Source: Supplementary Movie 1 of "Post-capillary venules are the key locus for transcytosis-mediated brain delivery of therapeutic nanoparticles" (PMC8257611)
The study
The authors use two-photon microscopy through a cranial window over the somatosensory cortex of living mice to follow how liposome nanoparticles, coated with an antibody (RI7217) against the transferrin receptor, interact with brain blood vessels.

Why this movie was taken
It is part of the basic validation of the nanoparticles as an imaging tool. Nanoparticles were given as a single bolus into the bloodstream. Left panel: RI7-L-A550, nanoparticles with the lipid dye Atto 550 (red). Right panel: RI7-L-A488, the same design with Atto 488 (green). The panels show different fields. The only signal is the nanoparticles themselves; no separate vessel or cell marker is shown. Images are Z-stacks over time, apparently shown as projections. The imaged volume contains arterioles, venules and capillaries, but vessel types are not labelled. The printed clock gives time after injection, 1 to 120 min, over 120 frames; the acquisition interval is not stated for this movie. The mice were probably anaesthetised wild-type C57Bl/6 (not stated for this movie). Scale bars 100 µm.

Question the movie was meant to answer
How does the nanoparticle fluorescence in the brain vessels behave over the two hours after injection, for each of the two dyes?

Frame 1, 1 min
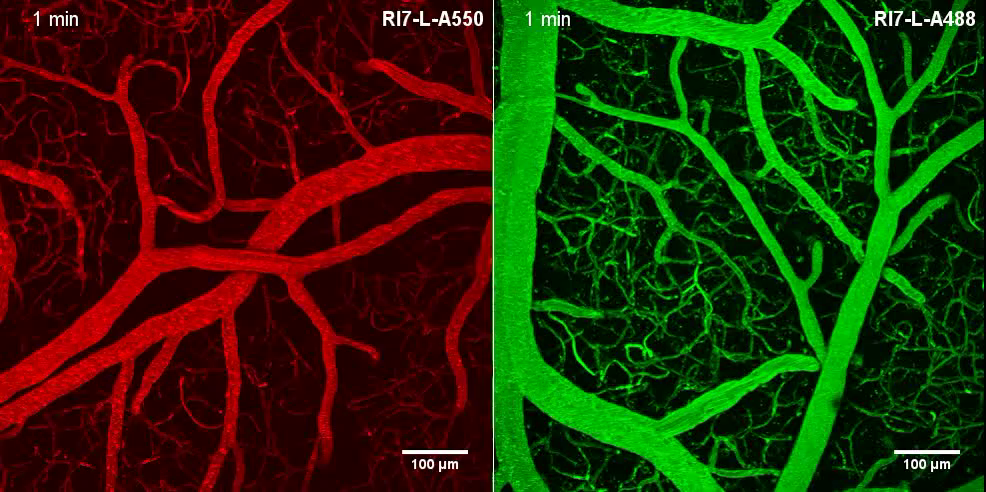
The mouse cortex is fed by pial arteries that branch over its surface and dive in as penetrating arterioles. These supply a dense capillary mesh that drains through ascending venules back to pial veins. The endothelium lining these vessels is sealed by tight junctions, which keep liposome-sized particles in the blood. Endothelial cells carry transferrin receptor, which normally binds iron-loaded transferrin and takes it up by clathrin-mediated endocytosis. From other work, this receptor is enriched in brain capillaries and venules relative to arterioles. RI7217 lets the liposomes grip it, so the experiment tests how long particles circulate and whether some are retained at the vessel wall.

One minute after injection, the bolus has already mixed through the plasma. Both formulations fill the lumens of large surface vessels and reach the capillaries, while the tissue between vessels stays dark, so no gross leak is visible. Fine streaks in the large vessels probably reflect moving blood, with red cells excluding the particles. Small bright spots lie among the capillaries, most clearly with Atto 488; they could be early bound particles, vessels seen end-on or tissue autofluorescence, and only persistence will help separate these. The stronger Atto 488 capillary signal may reflect field, depth or detection rather than better binding.

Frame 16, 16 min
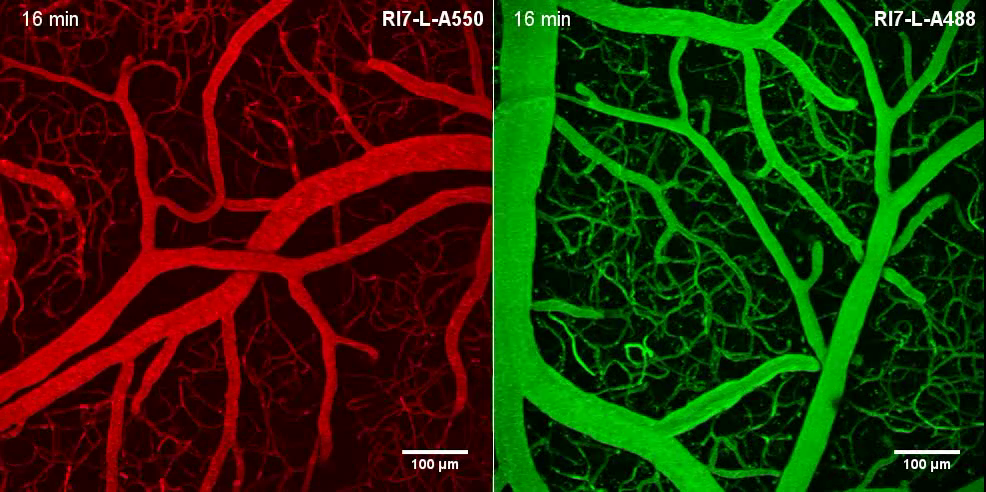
The liposomes keep circulating through the first quarter hour: large-vessel lumens stay filled with both dyes, the Atto 488 lumens losing only about 4% of their displayed brightness and the Atto 550 lumens gaining about 6%. The lumens are not saturated, so blood clearance is slow. The tissue between vessels stays dark, consistent with an intact endothelial barrier at this resolution.

The blood signal becomes more even, as the coarse bright speckle in the large vessels fades, mainly over the first 10 to 13 minutes. Red cells cannot explain this alone unless flow changed. Bright clusters or unusually large liposomes may have dispersed or been removed by liver and spleen macrophages; image averaging could look similar.

Atto 550 capillaries brighten gradually, by about 30%, so more can be traced. Early wall binding would do this, but so would a slow depth shift. The smoother large Atto 550 vessel also begins to narrow, from about 47 to 44 µm, as a muscular artery could. About half of the isolated Atto 488 spots persist in place, which argues against freely flowing particles but leaves bound liposomes, vessels seen end-on and autofluorescence.

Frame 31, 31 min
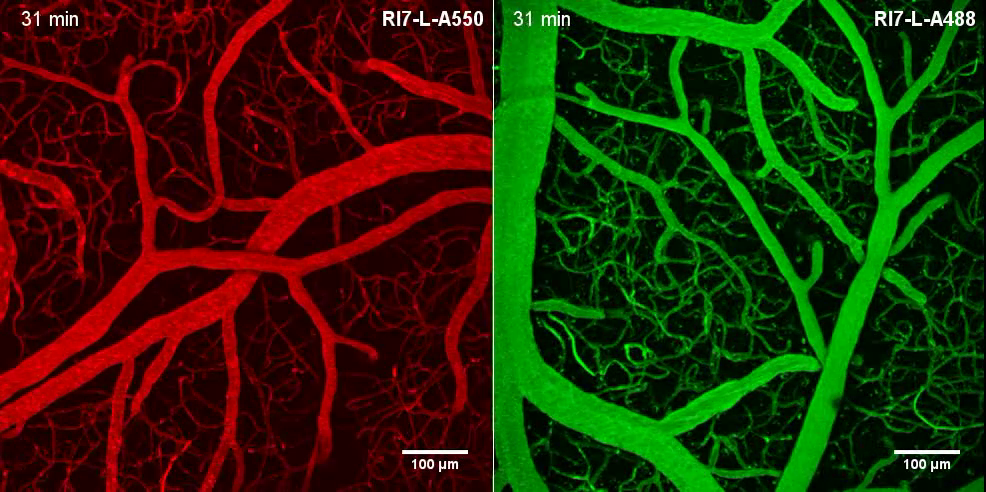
The pial arteries are changing calibre while the liposomes go on circulating. The smoother large Atto 550 vessel has narrowed by about 8% since the start and parts of its tree by up to 15%, whereas thin outer branches of the smooth Atto 488 tree have widened by 10 to 15%. The wide Atto 488 vessel stays at 59 µm. Smooth muscle tone would move arteries in this way, so the smooth trees are probably arterial and the grainier ones venous.

Atto 488 lumens have dimmed steadily by about 8%, the first measurable decline, through clearance, bleaching or both; Atto 550 lumens have barely changed. No haze gathers in the tissue.

Many Atto 550 capillary segments flicker, as single-file red cells and plasma gaps would make them. Others brighten at fixed sites and stay bright: one beaded capillary has roughly doubled. The Atto 550 capillary network is nearly 50% brighter than at 1 minute while the lumens are only about 5% brighter, which fits liposomes held at capillary walls, though a depth shift could contribute. About half of the early isolated Atto 488 spots remain, with no growth in number.

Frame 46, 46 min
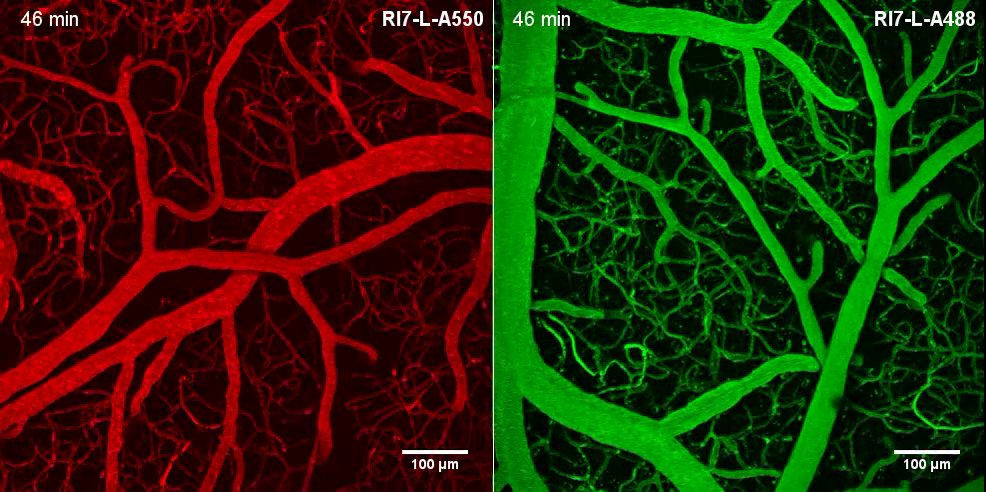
The liposomes still circulate in quantity at 46 minutes, but a retained fraction is becoming visible on Atto 550 capillaries. Fixed capillary sites that brightened earlier keep or extend their gain, and some form beads along one segment, while the Atto 550 lumens slip by a few percent. Moving plasma would not stay brightest at the same sites, so binding through transferrin receptor is now a reasonable reading; stalled plasma and a depth shift remain alternatives.

Atto 488 lumens are about 11% below the start, and this fall includes both the speckled wide vessel and the smooth straight trunk. A decline shared by both trees points to the plasma pool, bleaching or optics rather than to one vessel type.

The artery-like trees keep moving apart: the smooth Atto 550 trunk is about 10% narrower than at the start, and outer branches of the smooth Atto 488 tree are 15 to 20% wider, while the wide Atto 488 vessel and its side branch hold their calibre. Atto 488 capillaries do not accumulate signal overall, although one curved segment has brightened beside a longer-standing bright one. No haze builds in the tissue.

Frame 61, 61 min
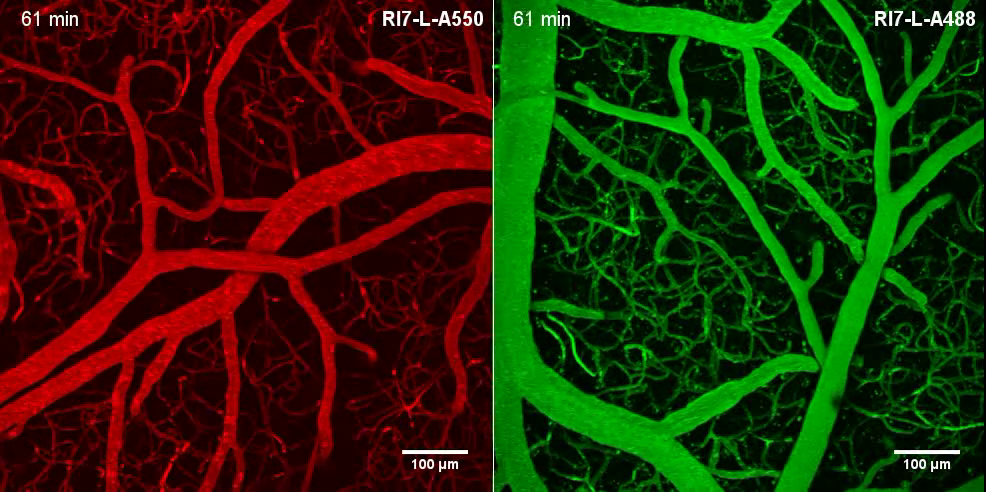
The liposomes remain mainly in circulating blood at one hour, but the pool is declining measurably: Atto 488 lumens are about 13% below their starting brightness and Atto 550 lumens about 5% below their peak. Clearance and bleaching would both do this. The tissue between vessels stays dark.

In the grainier Atto 550 vessel, the bright flecks change position and often form short streaks along or across the vessel. This favours moving blood, probably red cells and plasma sampled by the scan, over wall-bound liposomes there. The Atto 550 capillaries differ: fixed bright sites persist and slowly gain while the lumens dim, so retention is more likely in the capillary bed.

In the Atto 488 field, a bright loop and a long curved segment fade while another segment brightens elsewhere, probably through local red-cell content: a capillary carrying mostly plasma holds more liposomes. Brief stalls could contribute. Atto 488 capillaries show no overall accumulation.

The smooth Atto 488 tree goes on widening, one outer branch from 18 to 23 µm since the start, while vein-like vessels hold. Relaxing arterial smooth muscle is a probable cause.

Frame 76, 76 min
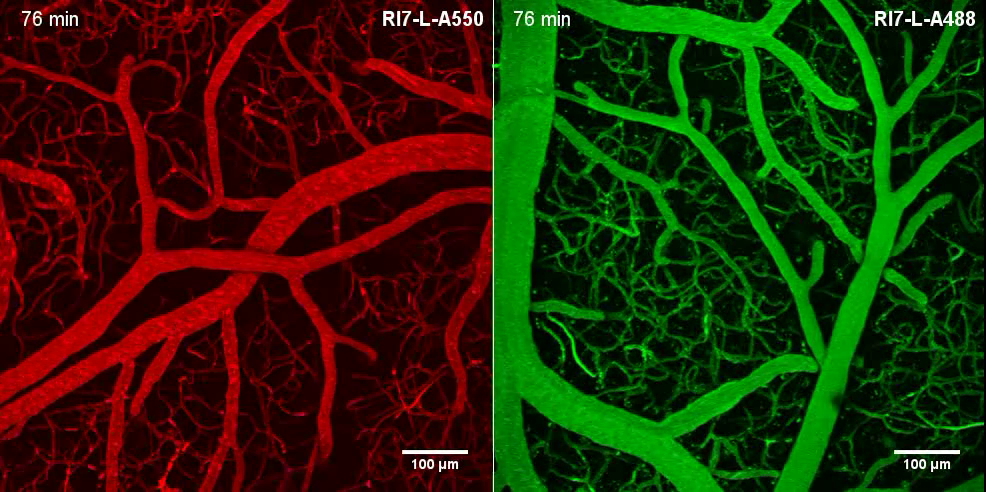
The smooth Atto 488 arterial-looking tree is dilating along its length. Since 61 minutes its straight trunk has widened from about 40 to 42 µm and the branch above it from 25 to 27 µm, while the wide vessel and its side branch do not change. Arteries have contractile muscle that veins largely lack, so this pattern strengthens the identification. In adult mice, volatile anaesthetics dilate cortical arterioles but not venules (PMC11568297); anaesthesia is one possible cause here, and carbon dioxide or neural activity are others.

In the Atto 550 field, the grainier large vessel and the side branches joining it become somewhat more coarsely speckled, with compact bright dots on the branches, some at their edges. Most flecks in the trunk are replaced within minutes, as flow would do. Edge dots could be bound liposomes on venous endothelium, but individual dots cannot be tracked securely.

Fixed Atto 550 capillary sites stay bright while the lumens dim, so retention there remains the stronger case. Atto 488 lumens are about 16% below the start, and no haze builds in the tissue: the pool declines slowly, without visible crossing into the brain.

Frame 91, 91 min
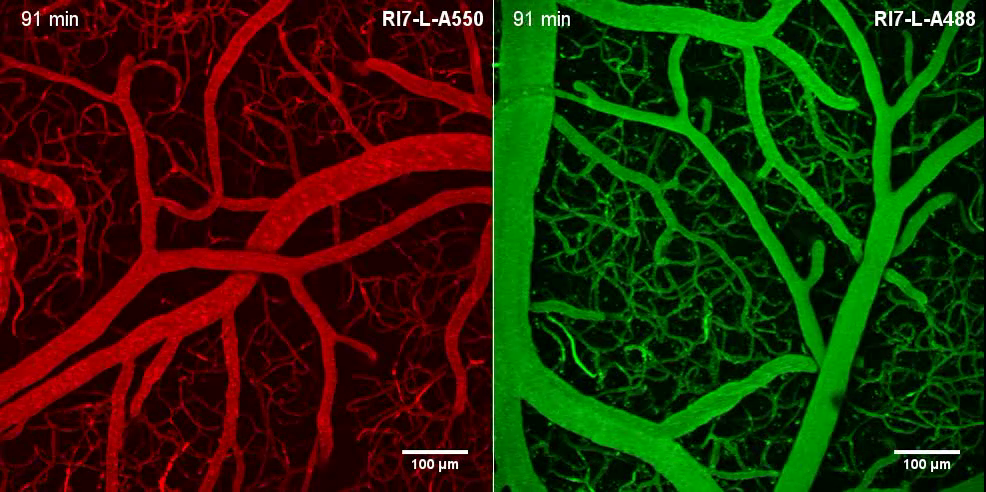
Blood still carries most of the liposomes at 91 minutes, and the main change is in the arteries. The smooth Atto 488 trunk reaches about 44 µm, some 15% wider than at the start, and its branches have also widened, while the wide vessel and its side branch stay constant. The smooth Atto 550 trunk is still about 15% narrower than at the start, although branches of its tree are widening. Calibre change concentrated in the smooth trees fits arterial tone, set differently in the two animals or fields.

In the grainier large Atto 550 vessel, the bright flecks rearrange between neighbouring time points, which favours moving blood. Its side branches remain coarsely dotted without clear gain, so binding there is plausible but not strengthened. Fixed capillary sites in the same field hold their brightness as the lumens fall by about a tenth from their peak, consistent with a retained capillary fraction that is no longer growing much.

Atto 488 lumens are about 18% below the start, and no haze gathers in the tissue. One curved Atto 488 segment stays bright throughout the interval, perhaps because it carries few red cells or flows slowly.

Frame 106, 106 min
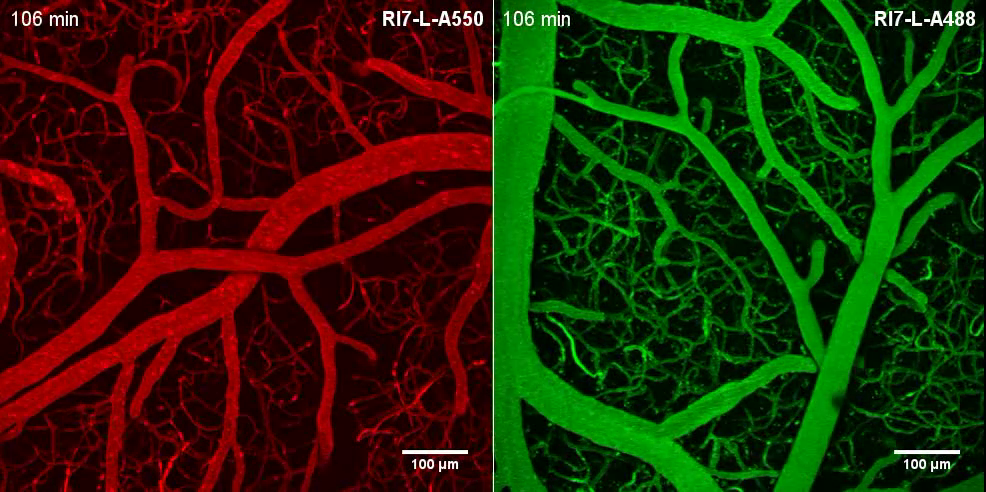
The liposomes still circulate at 106 minutes, with Atto 488 lumens about 19% and Atto 550 lumens about 14% below their early highest levels and no haze building in the tissue, so the plasma pool falls slowly and the barrier shows no gross leak.

The most abrupt change is in the Atto 488 field. Between 96 and 99 minutes, a slender surface branch crossing the widest vessel goes from a faint, broken outline to a continuous bright band, and it is still bright at 106 minutes. The branch belongs to the smooth, artery-like tree and probably lies over the wide vessel. It had already widened gradually from about 13 to 17 µm, so dilation alone does not explain so sudden a change; a small upward shift of brain or focus could have brought the wider branch into the imaged volume. The rest of that tree holds its dilated calibre. Fine dots also show on the wide vessel, perhaps bound to its upper wall, though the same shift could expose them.

In the grainier Atto 550 vessel, flecks keep rearranging, as flowing blood would make them. Its side branches stay dotted without clear gain, while fixed Atto 550 capillary sites remain bright.

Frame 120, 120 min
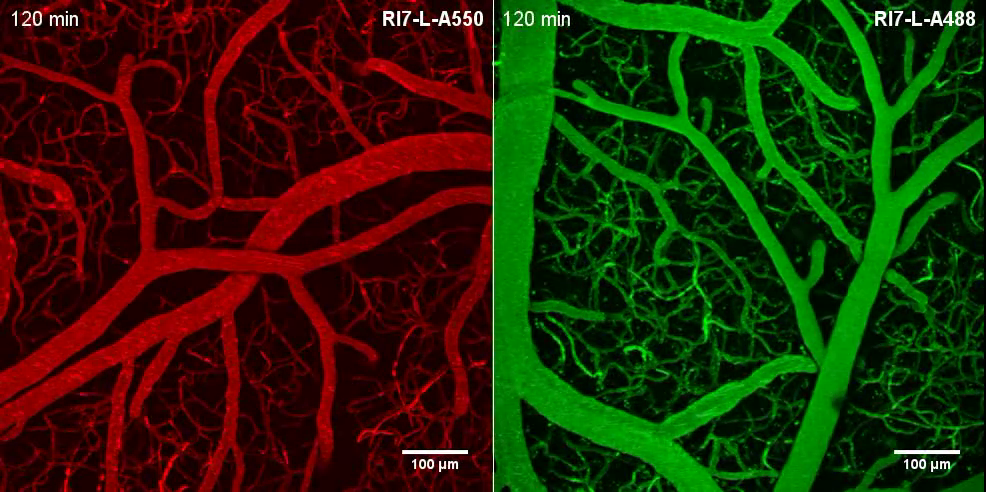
Two hours after the bolus, liposomes still circulate in quantity, at a reduced level. Displayed lumen brightness is about 22% below the start for Atto 488 and 18% below its peak for Atto 550, through clearance, bleaching or both. No haze builds in the tissue.

The slender Atto 488 surface branch fades where it crosses the widest vessel, from about 111 minutes, returns briefly at 115 to 116 minutes, and ends as a faint, darker band. Its calibre does not follow these reversals, which favours small depth shifts. The rest of its tree stays dilated.

In the grainier Atto 550 vessel, flecks keep rearranging and end more streak-like; the smoother neighbour also shows lengthwise streaks. Moving blood explains this better than fixed binding there. The capillaries are another matter: many fixed Atto 550 sites remain bright as the lumens dim, as wall-bound liposomes would.

The long-bright curved Atto 488 capillary dims from about 106 minutes, most steeply near 109, and settles by 115, while nearby segments brighten, probably through changing red-cell content, flow or depth. Only about a quarter of the isolated Atto 488 spots seen at the start are still found, so that field shows no progressive accumulation.

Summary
Pial arteries feed penetrating arterioles, capillaries and then venules, all lined by tight-junction-sealed endothelium. The liposomes label plasma, and RI7217 can tether some of them to endothelial transferrin receptor. By 1 min both formulations fill large vessels and reach capillaries. The coarse speckle in large vessels softens over roughly the first 10 to 13 min. The circulating pool then declines slowly: displayed lumen brightness ends about 22% below the start for Atto 488 and 18% below its 13–16 min peak for Atto 550. No haze builds between vessels, so the barrier shows no gross leak. Atto 550 capillaries behave differently: they brighten by nearly 50% by 31 min and stay bright, many at fixed sites, while the lumens dim. Atto 488 capillaries show no such gain. The arteries also change calibre: the smooth Atto 488 tree dilates by 15–40% in most branches, whereas the smooth Atto 550 trunk narrows by about 15% and barely recovers. The surface branch that brightened at 96–99 min faded, returned and faded again from 111 min, so depth shifts occur.

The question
The movie answers this largely. Both dyes keep brain vessels visible for two hours: the 1, 31, 61, 91 and 120 min frames show the same trees filled, capillaries traceable and tissue dark. The fall in lumen signal is modest and the lumens are not saturated, so either dye serves as a lasting label. Clearance and bleaching cannot be separated, and the dyes cannot be ranked, because fields and probably detection differ. Receptor-driven retention is suggested by fixed Atto 550 capillary sites but not proved, since depth may drift and no untargeted liposomes are shown. The paper's closer view of Atto 550 liposomes with circulating dextran (Supplementary Movie 3) does show puncta gathering along small-vessel walls by 30–120 min, and a review of this work places the liposomes on capillaries, then venules, but not arterioles (PMC9608573).

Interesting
First, calibre separates two vessel types. The wide, speckled Atto 488 vessel and its side branch stay within about 2%, while the smooth tree widens, its trunk from 39 to 44 µm mainly between 61 and 91 min. I am fairly sure the smooth trees are arterial, although the grainy Atto 550 trunk also widens by about 9%. Volatile anaesthetics dilate arterioles but not venules in adult mice (PMC11568297), but the cause here is unknown. An arteriole stain, blood-gas records and anaesthetic depth would test it.

Second, fixed Atto 550 capillary sites grow until roughly 60–70 min and then plateau; their area more than doubles over the movie. Bound liposomes are the likeliest reading, with moderate confidence; stalled plasma or a deeper focus could contribute. Untargeted liposomes and a plasma dye in the same field would decide.

Third, single Atto 488 capillaries change for long periods. One curved segment is bright until about 106 min and dim by 115 min; a nearby loop is bright until 46 min and fainter by about 51 min. Plasma-rich flow, a stall or depth could do this; confidence is low, and fast line scans with labelled red cells would test it. Isolated Atto 488 spots present at 1 min mostly do not last: about half remain at an hour and a quarter at the end. They may be bound liposomes, end-on vessels or autofluorescent cells, which pre-injection imaging would sort out.

